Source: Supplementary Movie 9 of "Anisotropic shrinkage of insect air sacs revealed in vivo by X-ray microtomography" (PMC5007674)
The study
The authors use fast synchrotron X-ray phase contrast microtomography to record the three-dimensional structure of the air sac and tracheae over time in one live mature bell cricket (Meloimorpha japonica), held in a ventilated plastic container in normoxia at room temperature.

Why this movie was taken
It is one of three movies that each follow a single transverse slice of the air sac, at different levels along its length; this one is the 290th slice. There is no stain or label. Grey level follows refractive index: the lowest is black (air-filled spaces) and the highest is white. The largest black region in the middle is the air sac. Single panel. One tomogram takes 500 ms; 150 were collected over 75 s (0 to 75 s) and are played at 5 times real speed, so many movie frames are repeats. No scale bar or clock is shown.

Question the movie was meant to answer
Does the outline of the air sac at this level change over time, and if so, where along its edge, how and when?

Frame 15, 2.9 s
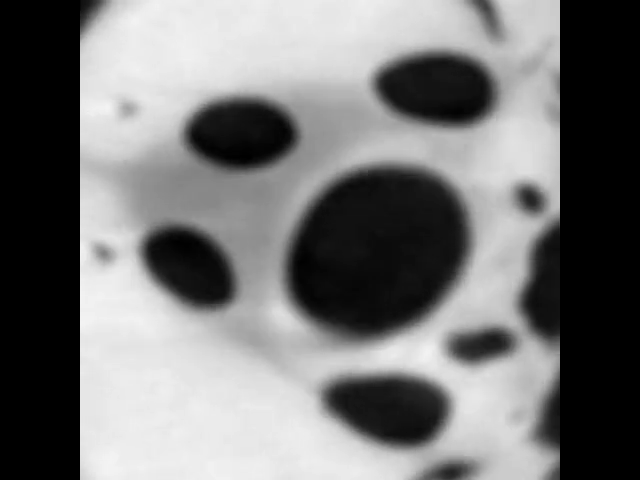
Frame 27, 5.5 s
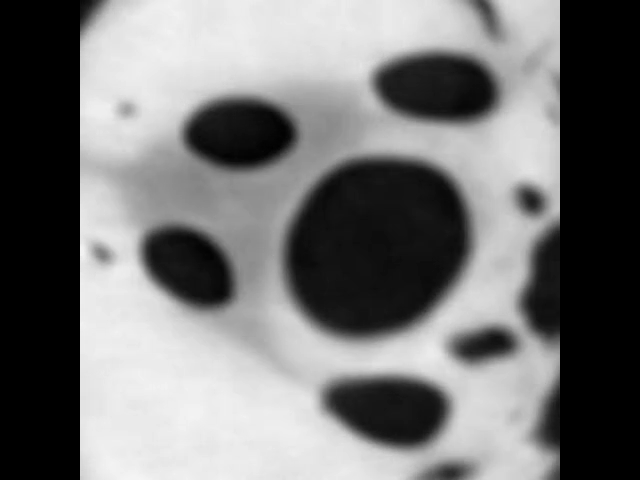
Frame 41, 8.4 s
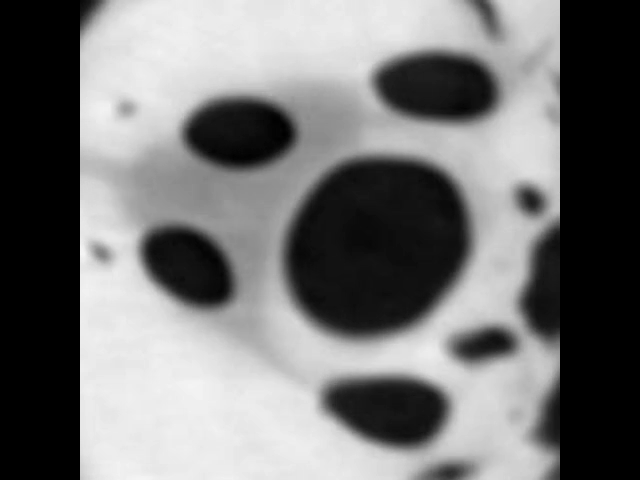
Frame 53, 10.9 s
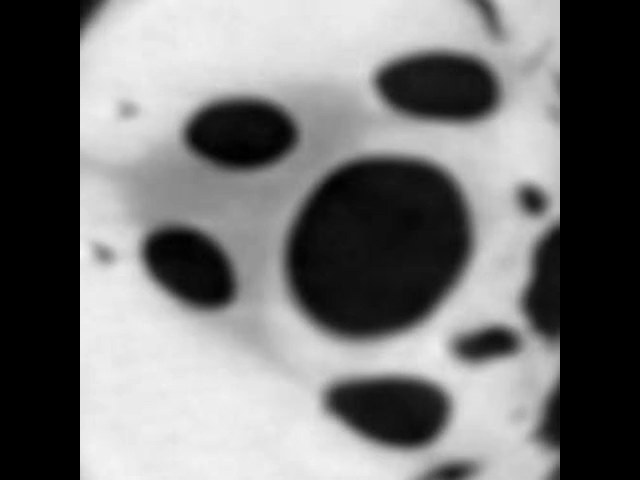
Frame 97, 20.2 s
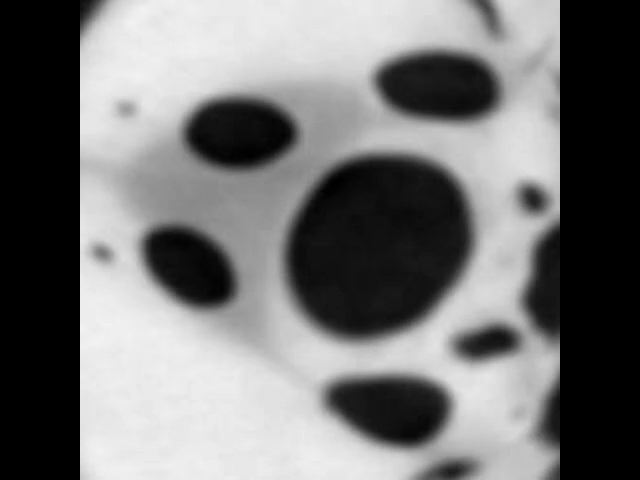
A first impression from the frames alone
Strokes alternate between a form with an inward rebound and a form without one. Seen: in the kymograph the wall moves outward at about 2.5, 14, 25, 36, 47 and 61 s. It then jumps inward past rest only after the 1st, 3rd and 5th (about 3.4, 25.6 and 47.9 s). The background does not predict a period-two pattern at near-constant intervals. Inference: two alternating motor programmes, alternation between left and right or between segmental muscle groups, or a slow oscillator at half the stroke frequency could cause it. Six strokes are few, and the 500 ms sampling could miss a short rebound.

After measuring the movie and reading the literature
Cricket air-sac strokes come in two forms
In one live cricket, a gas-filled sac twitches about every 10 to 14 seconds, and a second squeeze followed the first, third and fifth of six complete twitches, which is too few to show that the two kinds regularly alternate.

What could not be tested comes first. There is one animal, one 75 s recording, six complete strokes and no muscle or nerve signal. Neither regular alternation nor its cause can be settled.

What is seen is clear. In all seven strokes, including the truncated last, the lower-left wall is pushed out by 6.5 to 9.9 pixels and the upper-right trunk jerks sideways. In three of six complete strokes, the first, third and fifth, the wall then swings 5 to 10 pixels inward past rest while the left wall bulges. In the other three it simply returns. Wall position splits the two sets without overlap against noise of 1.1 pixels.

An imaging fault is unlikely. Scans are continuous, the sequence lasts two to three scans, and odd and even scans agree at rest. The same three strokes stand out in slice 180 and on the upper rendered sac. Slice 110 showed no matching rebound. Nearby trunks change area by about 1% more in these three strokes, a small effect noticed afterwards.

Several results speak against a clean two-state, every-other-stroke reading. Area and upper-wall indentation are graded, and stroke 6 falls between the forms. Perfect alternation of three and three has a chance of one in ten. Area dips shrink from 9.5 to 6.6 to 4.7%, and intervals lengthen. The seventh stroke leans towards no rebound when aligned by its peak. Aligned by onset, however, the recording ends about 1.3 to 1.45 s into it, before the 1.6 to 1.9 s at which earlier rebounds were sampled, so it does not decide the matter.

I favour a common trigger with an optional follow-on constriction at the front of the sac (0.6). A graded stroke with a threshold remains possible. Passive recoil fits less well, since the size of the outward push does not predict the rebound. Sustained period-two alternation stands at 0.35, random or fading order at 0.4.

The source paper, read with all four figures and the supplement, already plots the alternation as a 22.5 s period in slices 260-320 against 11.8 s in slices 150-210. What remains new is modest: the end wall moves in every stroke, and the long period reflects an added rebound in three of six.

The anatomy also allows that the chamber is a gas-filled crop; locust foregut ganglia have slow, two-pattern rhythms. That is untested, and I give it 0.3.

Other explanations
The first four concern what a rebound is; the last three concern its sequence.

1. Scan artefact (0.03). Against: 2-3 consecutive scans, resting parity offset 0.2 px, same times at another slice. For: some blur in stroke scans.

2. Rebound missed in strokes 2, 4, 6 (0.05). Against: continuous acquisition. A much shorter rebound could be blurred.

3. One graded stroke whose rebound appears above a threshold (0.2). For: graded area, stroke 6 intermediate. Against: wall position and left bulge do not overlap.

4. Passive elastic recoil (0.12). Against: outward peaks do not order the forms (stroke 5 at 7.0 px rebounds, stroke 2 at 8.2 px does not). For: upper-wall indentation is on average deeper in rebound strokes.

5. Half-frequency oscillator or period doubling (0.35). For: 1, 3, 5 at ~22 s spacing. Against: n=6, chance 0.1, later intervals lengthen, stroke 7 leaning against.

6. Random order, or fading with settling or X-ray exposure (0.4). For: falling area dips, no rebound seen after 48 s, authors note an erratic start. Against: perfect order in six.

7. Gating by the slice-110 rhythm (0.15). Approximate onset phases 331, 136, 32 degrees with rebound; 67, 243, 239 without; 342 for stroke 7. No tight clustering, but a broad gate is not excluded.

Left-right alternation is not supported: the same trunk and walls move in every stroke, but the other body side was not fully tested.

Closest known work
PMC5007674 (opened, nearest): the source; plots the same alternation as a 22.5 s volume period. Left as new: wall motion in every stroke, the added rebound in 3 of 6, its match at slice 180.

PMC3429060 (opened passages): locust hypocerebral ganglion has two burst patterns, one shared with the frontal ganglion; where slowly bursting, control averaged 0.073 Hz; foregut can pump air at the molt. Differs: isolated ganglia, no alternation, not an air sac.

PMC1831761 (opened passages): synchrotron movies of tracheal collapse lasting 1.0 s, an air bubble in a beetle oesophagus and a crop squeezed forward. Differs: no alternating forms in the passages read.

PMC11418177 (opened, opening passages only): flight air-sac pump in hawkmoths; different mechanism.

PMC6863954 and PMC4935945 (not opened, abstracts only): coupled singing and ventilation rhythms in crickets; cardiac alternans and wave block as analogy.

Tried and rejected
Repeated or dropped tomograms (150 distinct). Odd/even artefact (0.2 px). Tight phase gating. Movie 6 silhouette width (does not separate forms).

Corrected on re-check: I first held that neighbouring trunks do not separate the forms. Their positions do not, but two areas do slightly at the rebound scan: upper-right trunk 102.2, 101.8, 102.5% with rebound against 100.8, 100.5, 101.1% without (stroke 7: 100.0; noise 0.5); lower-left trunk 97.4, 98.7, 98.1% against 99.0, 99.2, 99.2% (stroke 7: 98.8; noise 0.8). Small and found after the fact.

Also withdrawn: that stroke 7 breaks the pattern, and that the upper wall always recovers later in rebound strokes (stroke 6 is as late). 'All-or-none' now applies to wall position only.

Literature searches found no insect match for alternating strokes.

